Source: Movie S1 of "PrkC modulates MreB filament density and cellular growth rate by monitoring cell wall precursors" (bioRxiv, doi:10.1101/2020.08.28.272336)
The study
The authors ask how B. subtilis adjusts the building of its cell wall to the nutrients available. They compare single-cell growth rates with the behaviour of MreB, a protein that forms short membrane-associated filaments and belongs to the Rod complex, which inserts new wall material.

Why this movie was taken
It is part of the basic description of MreB in cells growing in different media. Living cells of strain bYS09 express MreB-mNeonGreen, shown in white on black. Five panels, side by side, are labelled LB, CH, Glucose, Glycerol and Maltose. CH is casein hydrolysate medium; the three sugar or glycerol labels most likely mean S750 minimal medium with that carbon source. Cells lie under an agarose pad and are imaged by TIRF-SIM, which shows only the cell surface near the coverslip. Images are 1 s apart, with 100 ms exposures; 60 frames, no printed clock. Scale bar 1 µm.

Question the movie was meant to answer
How does MreB look and behave over time in cells grown in each medium, and does anything differ between media?

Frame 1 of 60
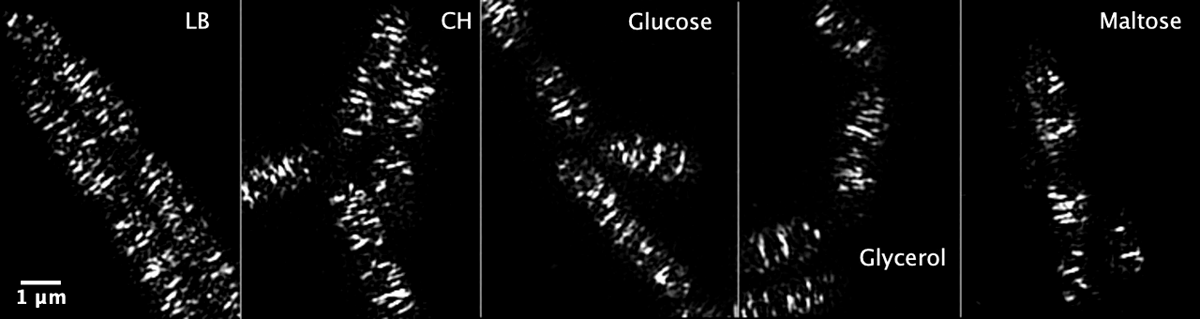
Each rod-shaped *B. subtilis* cell holds its turgor with a thick peptidoglycan wall and must keep inserting new material along its sides to elongate. MreB, an actin relative, polymerises into short filaments on the inner face of the membrane. In earlier work, these filaments align with the direction of greatest membrane curvature, around the circumference [PMC5854468], and travel that way with the Rod complex's transglycosylase RodA and transpeptidase PBP2A/PbpH. Wall synthesis drives the motion, so each moving filament marks a probable site of insertion. The experiment asks whether nutrients change the number of these sites, their speed, or both.

In all five media, MreB-mNeonGreen is already assembled into many separate short bars, mostly lying across the cell's long axis. The cells therefore have circumferentially oriented Rod machinery whatever their food. Bars are scarce at tips and junctions between cells, consistent with MreB's known preference for the cylinder over the poles. LB, where two chains of cells lie side by side, and CH carry similar numbers of bars per visible area; maltose carries about a quarter fewer, with bare gaps between groups. That hints at more insertion sites in rich medium, but TIRF samples only part of each cell and contrast may differ between panels. One still frame cannot show which filaments are moving.

Two CH cells lie side by side above the junction: the one nearer the leftmost cell is the 'upper cell', its partner above the small cell the 'upper neighbour'.

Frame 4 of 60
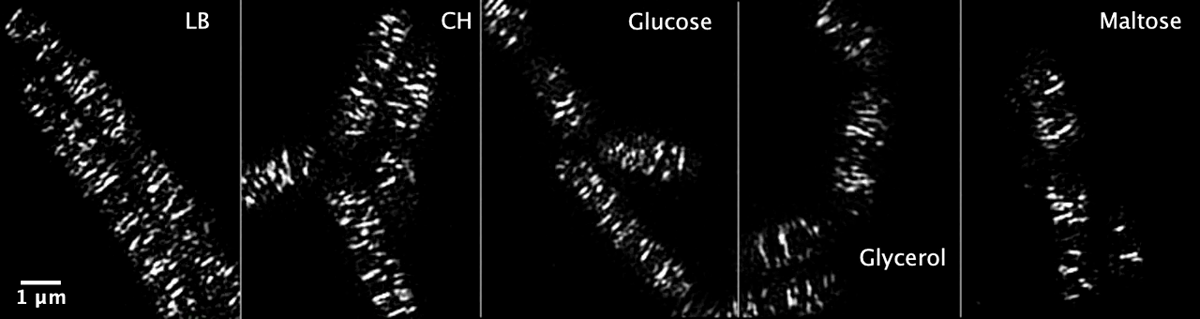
Within three seconds, MreB filaments shift and regroup around the cell's girth while the cells themselves do not measurably lengthen. Even a 20-minute doubling time would add only about 0.2% in this time. In the leftmost CH cell, short bars near mid-length become one longer band spanning most of the visible width. In the CH cell below the junction, separate pieces likewise line up into a near-continuous bar. Bars mostly keep their place along the long axis, so the change runs across the cell, as expected if Rod complexes move circumferentially. At the tens of nanometres per second reported for MreB, a filament would travel about a tenth of a micrometre, so neighbours on one track could plausibly meet or overlap. Polymerisation, or filaments entering the TIRF field, could look the same.

Several glycerol and maltose bars stay recognisable throughout, including the pair in the small maltose cell. That shows filaments persist for seconds, but crowding in LB and CH makes individual bars harder to follow, so speeds cannot yet be compared.

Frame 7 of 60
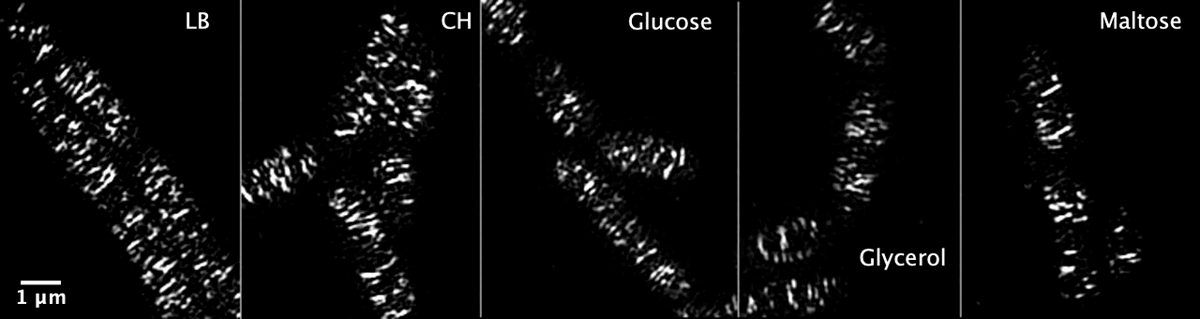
In the CH cells, MreB filaments keep travelling across the cell, and one can now be followed. Near the junction-facing end of the upper CH cell, an isolated bar slides roughly 0.2 µm along its own length toward the cell's flank, without moving noticeably along the cell. Its trailing end moves too, so growth at one end alone cannot explain the shift. A fainter piece just ahead seems to join it, so part of the apparent 60–80 nm/s may be merging.

The long band in the leftmost CH cell breaks into pieces again, while in the small CH cell beside the junction, scattered bars line up into about three parallel rows. These bands are therefore probably chance alignments of independent Rod complexes passing one another, rather than stable rings, though new polymerisation remains possible.

In maltose, both main bars of the small cell stay bright in nearly the same places, and the lower one briefly sheds a short piece. In the upper cell, the long tilted bar has begun to shift along its own length, only about 0.1 µm in three seconds. Nutrient-poor cells are thus also dynamic, but three seconds cannot rank speeds between media.

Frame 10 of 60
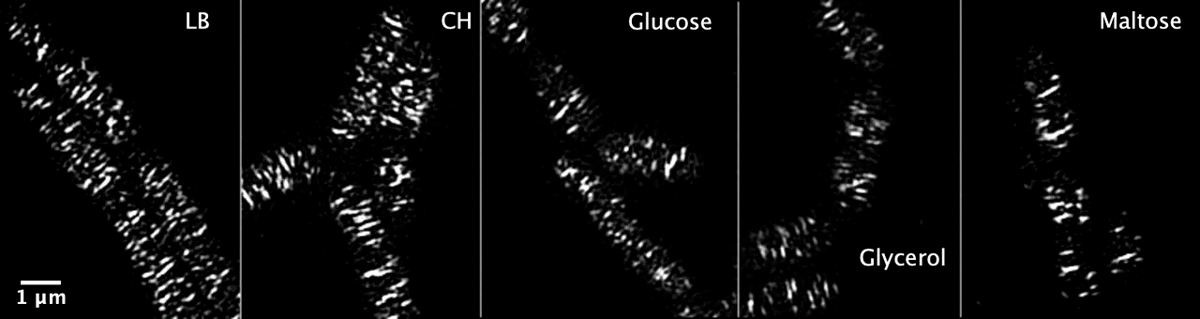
Rod complexes in the CH cells continue to move independently, and the filament tracked earlier now reaches the edge of the visible surface. Its leading end stops advancing at the flank while the bar, after a brief overlap with a neighbour, ends up shorter. It is probably rounding the cell and leaving the TIRF field, although depolymerisation would look similar. The rows in the small CH cell merge into a branched cluster within three seconds, which strengthens the case against stable rings. Just below it, a short bar seems to slide across the cell at roughly 80 nm/s while its neighbour does not follow, as expected if each complex is driven by its own synthesis.

In the lower-left glycerol cell, the prominent mid-cell bar fades and breaks up, whereas a bright pair in the middle glucose cell and the curved bar in the upper maltose cell persist. Filaments thus vary in how long they stay visible even in minimal media, so these few examples do not establish a nutrient effect.

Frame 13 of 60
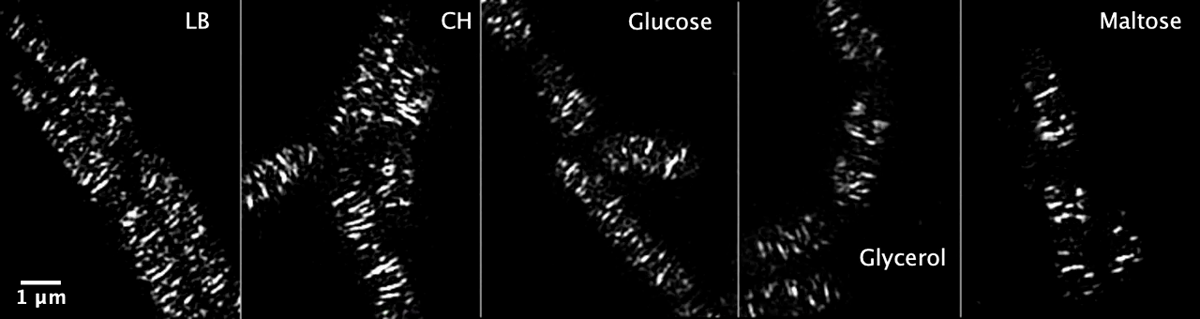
Within a single CH cell, Rod complexes circle the wall in opposite directions. In the cell below the junction, a short bar near the junction slides steadily toward one flank, along its own length, covering roughly 0.3 µm in three seconds and fading as it goes. Less than 1.5 µm further along the same cell, at least three MreB bars move the other way at a similar speed, roughly 80–90 nm/s. Cell drift, rolling or a rotating MreB scaffold would carry them all together, so each complex is probably pulled separately by its own wall synthesis. MreB filaments are known to be antiparallel [PMC4051119], with no built-in polarity, which fits travel either way. In LB, glucose and glycerol, too, bars slide toward both flanks, so two-way travel is not special to CH.

The small CH cell's branched cluster breaks up into separate bars, another transient grouping. A tiny ring there in the last frame may just be neighbouring filaments.

In the upper maltose cell, the long tilted bar is creeping rather than resting: since the start it has slid about 0.25 µm along its own length, at 20–25 nm/s, away from the small cell's side. Most bars around it hardly move.

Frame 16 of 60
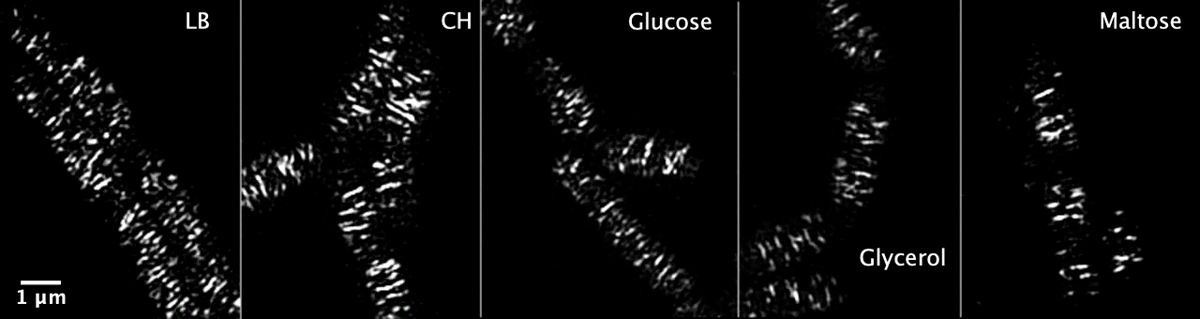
MreB filaments in the CH cells keep translating around the girth, and one shows movement and regrouping together. In the cell below the junction, two end-to-end pieces close into a single bar that slides toward the flank facing the small cell. Both ends advance by roughly 0.2–0.25 µm in three seconds (about 70–90 nm/s), so this is transport rather than growth at one end. Just beyond it, another bar splits into two offset pieces, as expected when independently driven Rod complexes had merely lined up.

The tiny ring in the small CH cell comes apart within a second, supporting the chance-grouping reading. Further along that cell, a bar fades and fragments while much of it is still well inside the visible surface. Rounding the flank cannot easily explain that, so filaments probably also disassemble or leave the membrane, though fluctuating SIM contrast could contribute.

In the upper maltose cell, the long bar keeps creeping toward its flank at about 20 nm/s, several times slower than the CH bar, while others in the same cell stay put. Slow and stationary filaments therefore coexist there too.

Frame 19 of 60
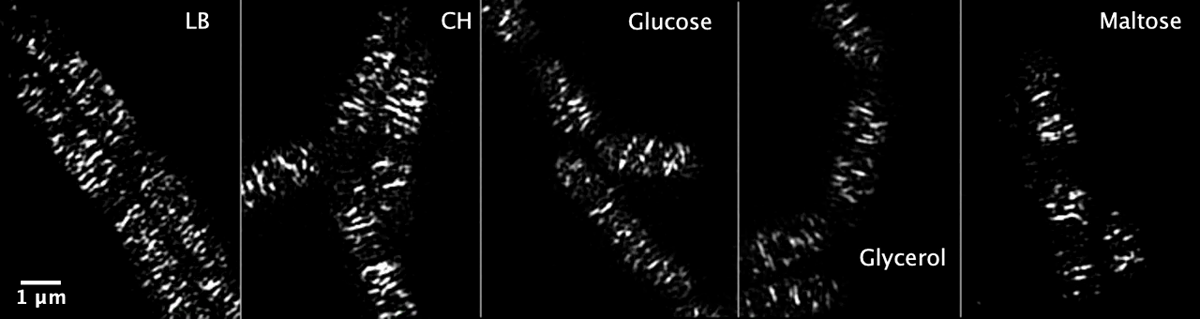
MreB filaments in the CH cell below the junction now pass close neighbours going the other way. The bar followed last time stops advancing at the flank facing the small cell while its trailing end keeps closing by about 0.3 µm, leaving roughly half its length visible. It is probably rounding the wall out of the TIRF field, although disassembly from the trailing end would look similar. Within about half a micrometre, two short bars slide toward the opposite flank at roughly 80–90 nm/s. This tightens the earlier evidence: opposite travel at such close range argues strongly against cell rolling or a shared rotating scaffold, and for separately driven Rod complexes. In one LB cell, bars within half a micrometre of each other likewise glide in opposite directions at about 50 nm/s.

A longer CH bar just beyond them extends to the facing flank within the last second, too abruptly for steady travel, so it probably joined a fainter piece ahead.

In the small CH cell, one bar shifts slightly toward its outer flank while a bright group nearby barely moves, so motion is uneven even in one cell. In maltose, the upper cell's long bar nears its flank and shortens, other bars there stay put and the middle cell's regroup; a nutrient effect on speed remains unproven.

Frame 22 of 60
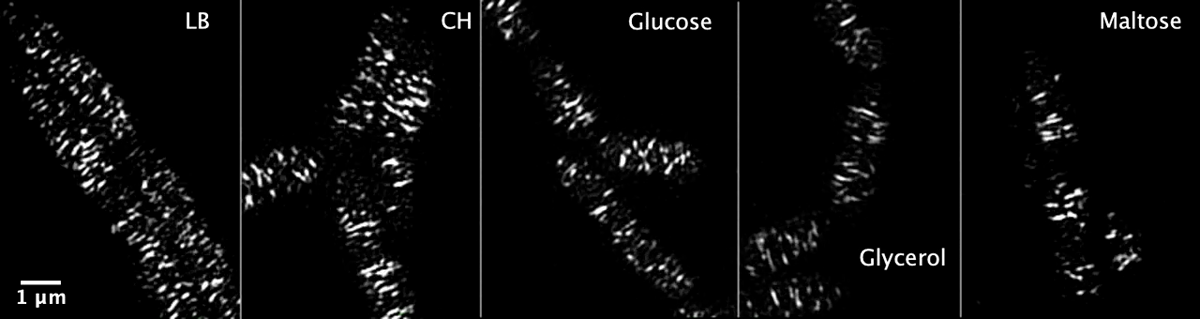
Rod complexes in the small CH cell beside the junction now travel in step. Two neighbouring MreB bars slide toward its outer flank, and both ends of each advance by about 0.2 µm in three seconds (60–80 nm/s), so this is transport, not growth. Less than a micrometre away, a short bar at the end of the upper neighbour shifts the opposite way at a similar speed, which rules out drift of the whole field.

In the leftmost CH cell, a zigzag band parts near its middle. Its two pieces separate toward opposite flanks while another bar slides about 0.3 µm across the cell, again as expected if independently driven complexes had merely lined up.

At the near end of the cell below the junction, one short bar fades within about two seconds well inside the visible surface, probably through disassembly or membrane detachment.

A bright bar in the lower glucose cell hardly moves, but it is not representative: elsewhere in the glucose cells, bars glide both ways at roughly 35–40 nm/s. That is brisk enough to show active wall synthesis, though slower than most moving bars in CH.

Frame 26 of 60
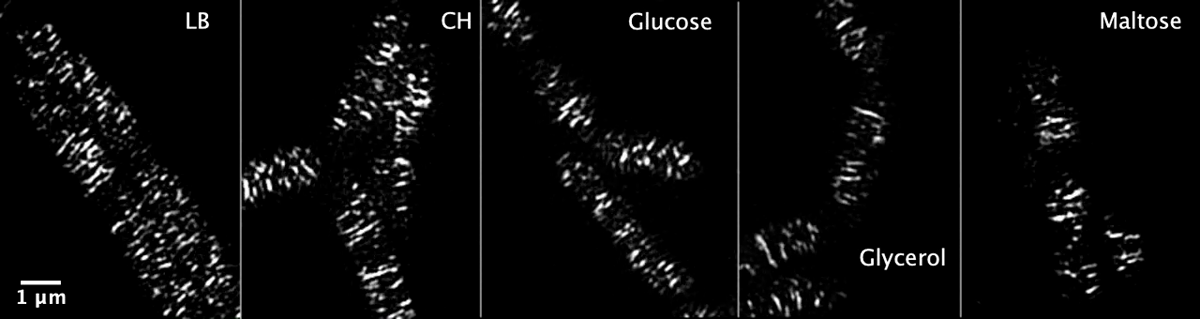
Rod complexes in the CH cells now enter the visible surface on some flanks while leaving it on others, as circumferential travel requires. In the leftmost cell, several MreB bars move inward from one flank; in one, both ends advance and more of its length appears, averaging about 55 nm/s. In the upper CH cell, a bar holds its leading end at the outer flank while its trailing end closes by roughly 0.3 µm in four seconds, probably rounding the wall out of TIRF.

The two bars that moved in step in the small CH cell uncouple: one continues about 0.3 µm toward the flank while the other hardly moves, so their matched motion was temporary. Near the junction, a short bar appears well inside the next cell's surface and lasts at least two seconds, perhaps newly assembled or membrane-bound. The comb-like group in the upper neighbour ends on one straight line, so it may be a SIM artefact rather than joined filaments.

The upper maltose cell's long bar ends a slow crossing the same way: having moved about half a micrometre in all, it reaches the flank and shrinks to a short remnant. Other maltose bars largely keep their places, except in the small cell, where they regroup.

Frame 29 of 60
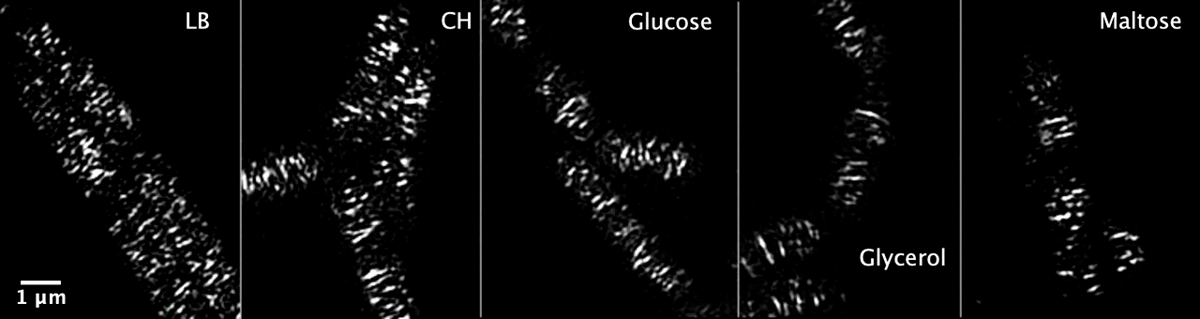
The Rod complexes in CH include paused members as well as moving ones. In the small cell beside the junction, three stacked MreB bars hold nearly the same places, though some shorten slightly. Two of them are the bars that had slid in step toward the outer flank: the lower stopped first, and the upper slows to a halt now. They are therefore not fixed structures but filaments that have stopped, perhaps waiting for wall precursor or enzymes, or pulled equally both ways. In other work, MreB in this species often pauses for tens of seconds between runs [PMC11208587]. Less than 1.5 µm away, at the near end of the cell below the junction, a short bar slides steadily about 0.2 µm toward the outer flank (roughly 70 nm/s). A long glycerol bar also stays put, so a lingering bar alone is weak evidence for a nutrient effect.

In the upper CH cell, a bar meets a piece ahead to form a band about 0.7 µm long. A second later the band is shorter, with a fragment left behind: another brief alignment. Beside the three paused bars, a faint pair brightens almost in place, probably through assembly or membrane binding, though SIM contrast could contribute.

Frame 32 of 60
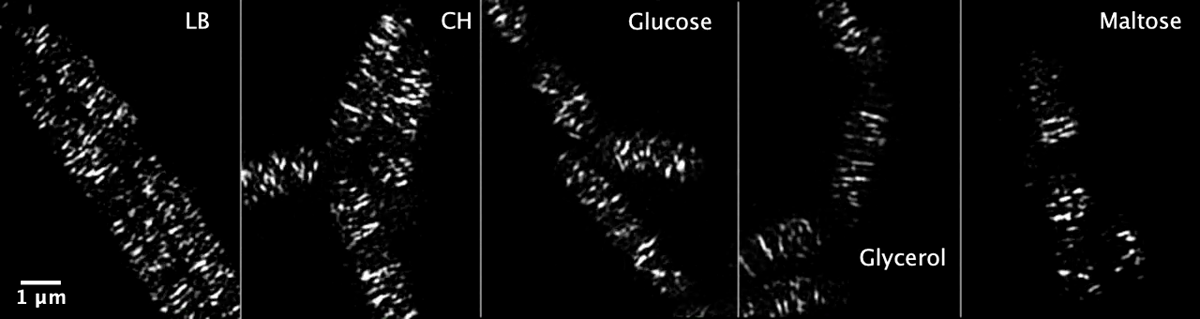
Moving and lingering Rod complexes work side by side within one CH cell. In the small cell beside the junction, a short MreB bar slides steadily along its own length toward the outer flank, about 0.25 µm in three seconds (roughly 80 nm/s). Less than half a micrometre away, a similar bar hardly shifts. Because they share a cytoplasm, and presumably a precursor supply, a cell-wide shortage cannot easily explain the lingering bar. Local loss of synthesis or overlapping, oppositely moving filaments are likelier. Toward the junction-facing end of the upper CH cell, another bar stays put while becoming longer and more continuous, probably by growth or joining.

In glycerol, the long bar that had stayed put begins to shorten and fragment, so its persistence was temporary. Faint parallel bars then fill the gap below it, perhaps newly assembled filaments, although their regular spacing could be a SIM artefact.

The other media move at the same time. Across all bars that persist through these three seconds, the typical shift is about 55 nm/s in CH, 40 in LB and 30–35 in glucose and glycerol. In maltose half the bars barely move, including the upper cell's parallel stack.

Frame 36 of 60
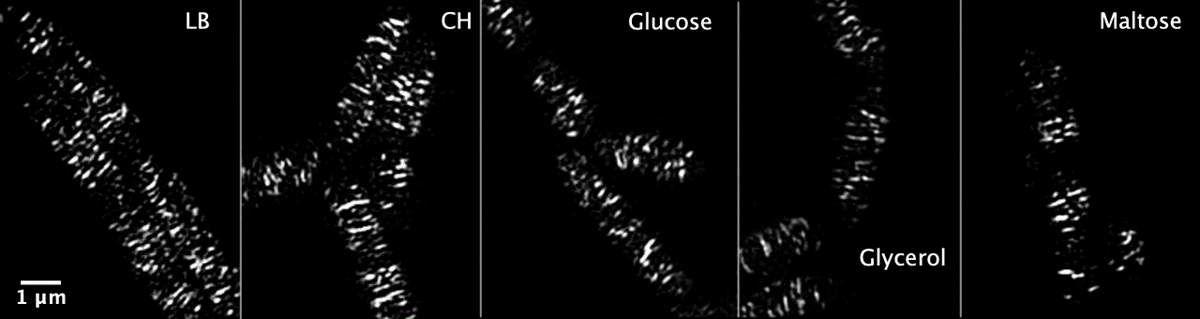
Rod complexes in the CH cells keep arriving, passing and disbanding independently. In the small cell beside the junction, a short MreB bar, probably the one followed last time, slides another 0.3 µm toward the outer flank in four seconds (about 80 nm/s) and draws level with a neighbour roughly 0.2 µm away that barely moves. The resulting stack is therefore partly a chance meeting. In the cell below the junction, separate pieces link into a band about 0.8 µm long that lasts at least two seconds, through alignment or joining.

Toward the upper cell's junction-facing end, the bar that had lengthened in place loses about 0.3 µm of its inner end within roughly a second. That is much faster than the transport seen here, so breakage or disassembly fits better than rounding the flank. Nearby, another bar keeps its outer end at the flank while its inner end advances at about 65 nm/s, as if entering TIRF, though growth is possible.

In the upper maltose cell, the stacked bars stay, but nearer the cell's far end a short bar leaves one flank and moves inward by about 0.1 µm. Poor medium thus slows or stops some Rod complexes without stopping all.

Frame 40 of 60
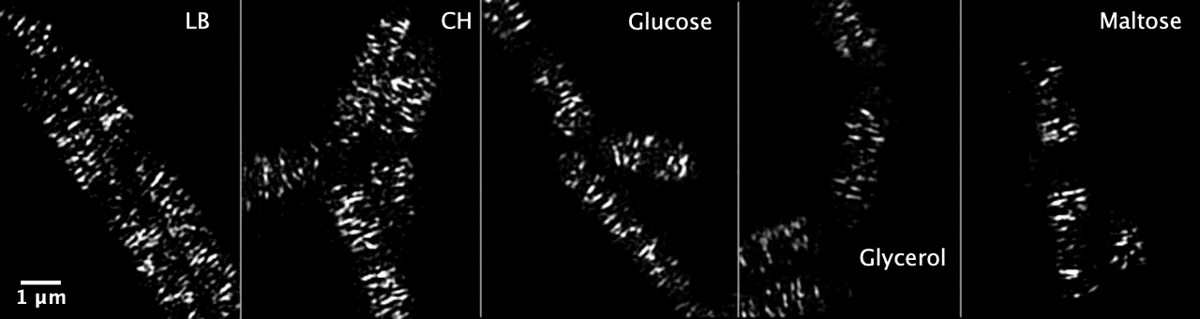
Rod complexes in the CH cells keep up steady circumferential transport while chance groupings fall apart. At the junction-facing end of the upper neighbour, a short MreB bar glides about 0.3 µm along its own length toward the outer flank in four seconds (roughly 75 nm/s). In the small cell beside the junction, an isolated bar covers a similar distance. The stack at this cell's outer flank hardly shifts, so field drift cannot explain either movement; its lowest bar has now stayed put for some 16 s after its earlier run. On the opposite flank, a short bar appears, brightens and moves inward, probably rotating into TIRF, though new assembly is possible.

The 0.8 µm band in the cell below the junction shortens and thickens, then resolves into a branched group of offset pieces. That favours temporary alignment over lasting joining.

A bright bar group in the lower glucose cell fades and breaks up. In the upper maltose cell, the bar that left the flank continues inward at about 40 nm/s while a longer one near it starts toward the opposite flank and the older stack stays. Maltose therefore holds stationary and clearly moving Rod complexes side by side, much as CH does.

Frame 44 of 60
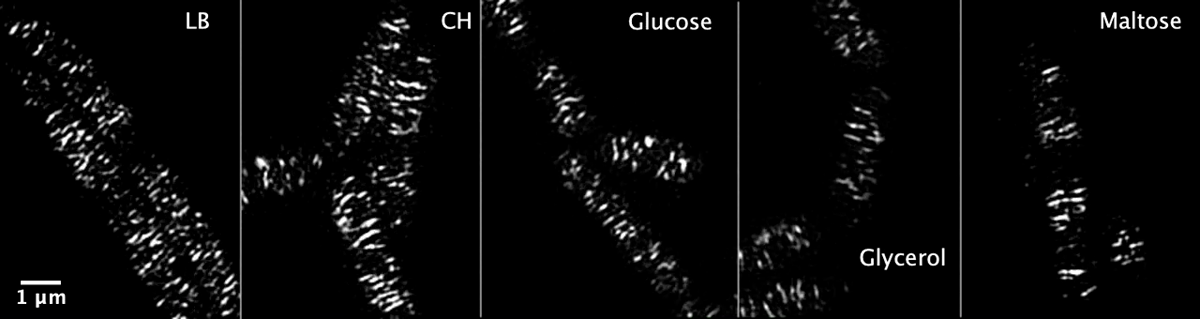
Rod complexes in the CH cells now catch up with slower neighbours, which shows how some long bands arise. In the small cell beside the junction, a short MreB bar moves 0.3–0.4 µm toward the outer flank in four seconds (roughly 80–95 nm/s) and closes up end to end with a bar that stays put there. Whether the filaments join or only abut cannot be resolved.

In the upper neighbour, a branched group straightens into a band. Its leading end advances toward the outer flank at about 85 nm/s, then most of it separates from a small piece left behind, as if moving and lingering filaments had only been aligned. At that cell's junction-facing end, two pieces link within a second into a 0.8 µm band, which breaks into offset pieces two seconds later.

Maltose now shows two-way travel as clearly as CH. In the upper cell, two bars about a quarter of a micrometre apart slide past each other toward opposite flanks at roughly 30–40 nm/s, each keeping its shape. Rod complexes on neighbouring tracks evidently do not block each other. Most of the older stacked bars in that cell and the next move little.

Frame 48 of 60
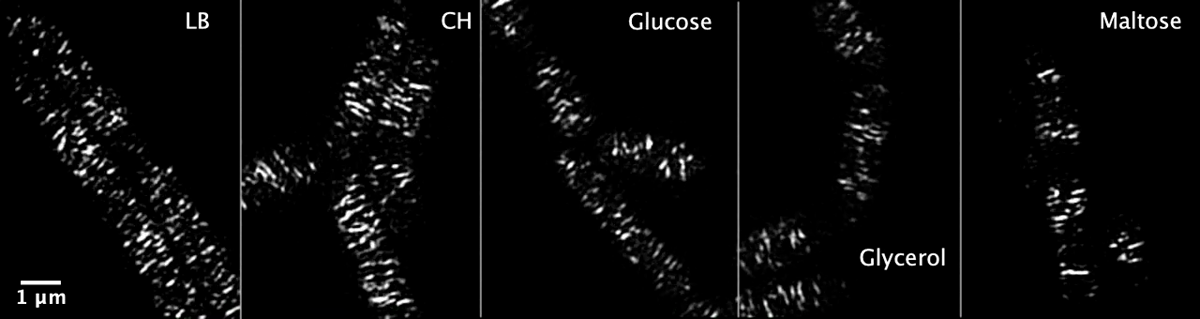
Rod complexes in the CH cells can follow one another along nearly the same track. In the cell below the junction, near its junction-facing end, a short MreB bar glides about 0.3 µm toward the outer flank in four seconds (roughly 80 nm/s). A second bar becomes clear about 0.4 µm behind it midway and then keeps pace. Two independently driven complexes could do this by chance; a broken filament whose pieces are still moving is also possible.

The leftmost cell now shows close-range opposite travel too: near its junction end, two bars less than half a micrometre apart each shift about 0.2 µm toward opposite flanks. At its other end, a compact patch at one flank opens into two parallel bars reaching inward, probably filaments rotating into TIRF. Branched groups in the upper cell also resolve into parallel bars.

The upper maltose cell's long-lived cluster dims and fragments. In the lowest cell of that chain, a long bar lengthens by about 0.1 µm at the end facing the small cell, while its other end stays. Growth at 25 nm/s, or a moving filament sliding out from beneath a resting one, would both do this.

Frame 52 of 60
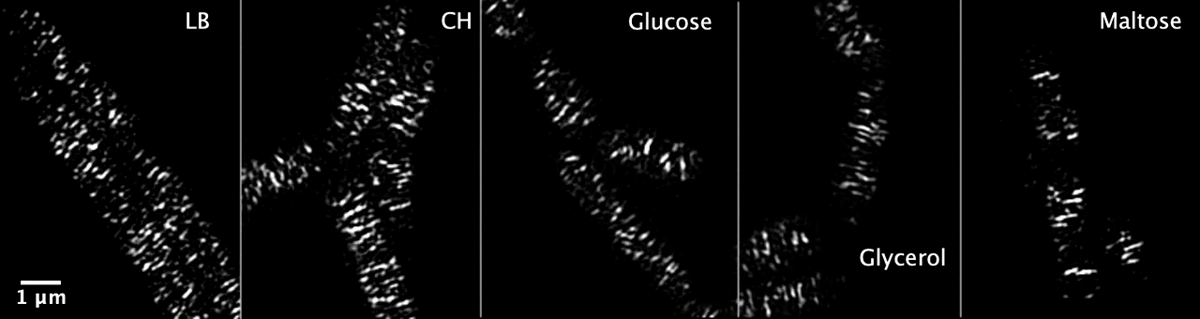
Rod complexes in the CH cells now build a band from filaments travelling toward each other. In the small cell beside the junction, one short MreB bar moves toward the outer flank at roughly 75 nm/s while another comes in from that flank at about 50–70 nm/s. They meet nearly end to end as a band about 0.5 µm long. Because its parts arrive from opposite sides, this band need not be a newly grown filament, though we cannot see whether they join or slide past.

Higher in the same cell, a bar glides about 0.3 µm toward the outer flank in four seconds. A second piece appears behind it, links with it for about a second, then separates while following the same way, another case of two complexes on nearly one track.

In the leftmost cell, a bar appears at one flank, brightens over two seconds and shifts slightly inward, probably rotating into TIRF, though new assembly is possible.

The long maltose bar in the lowest cell of its chain now moves as a whole: both ends shift toward the side of the small cell, by about 0.1 and 0.15 µm (25–40 nm/s). Even near-full-width bars can therefore travel, slowly.

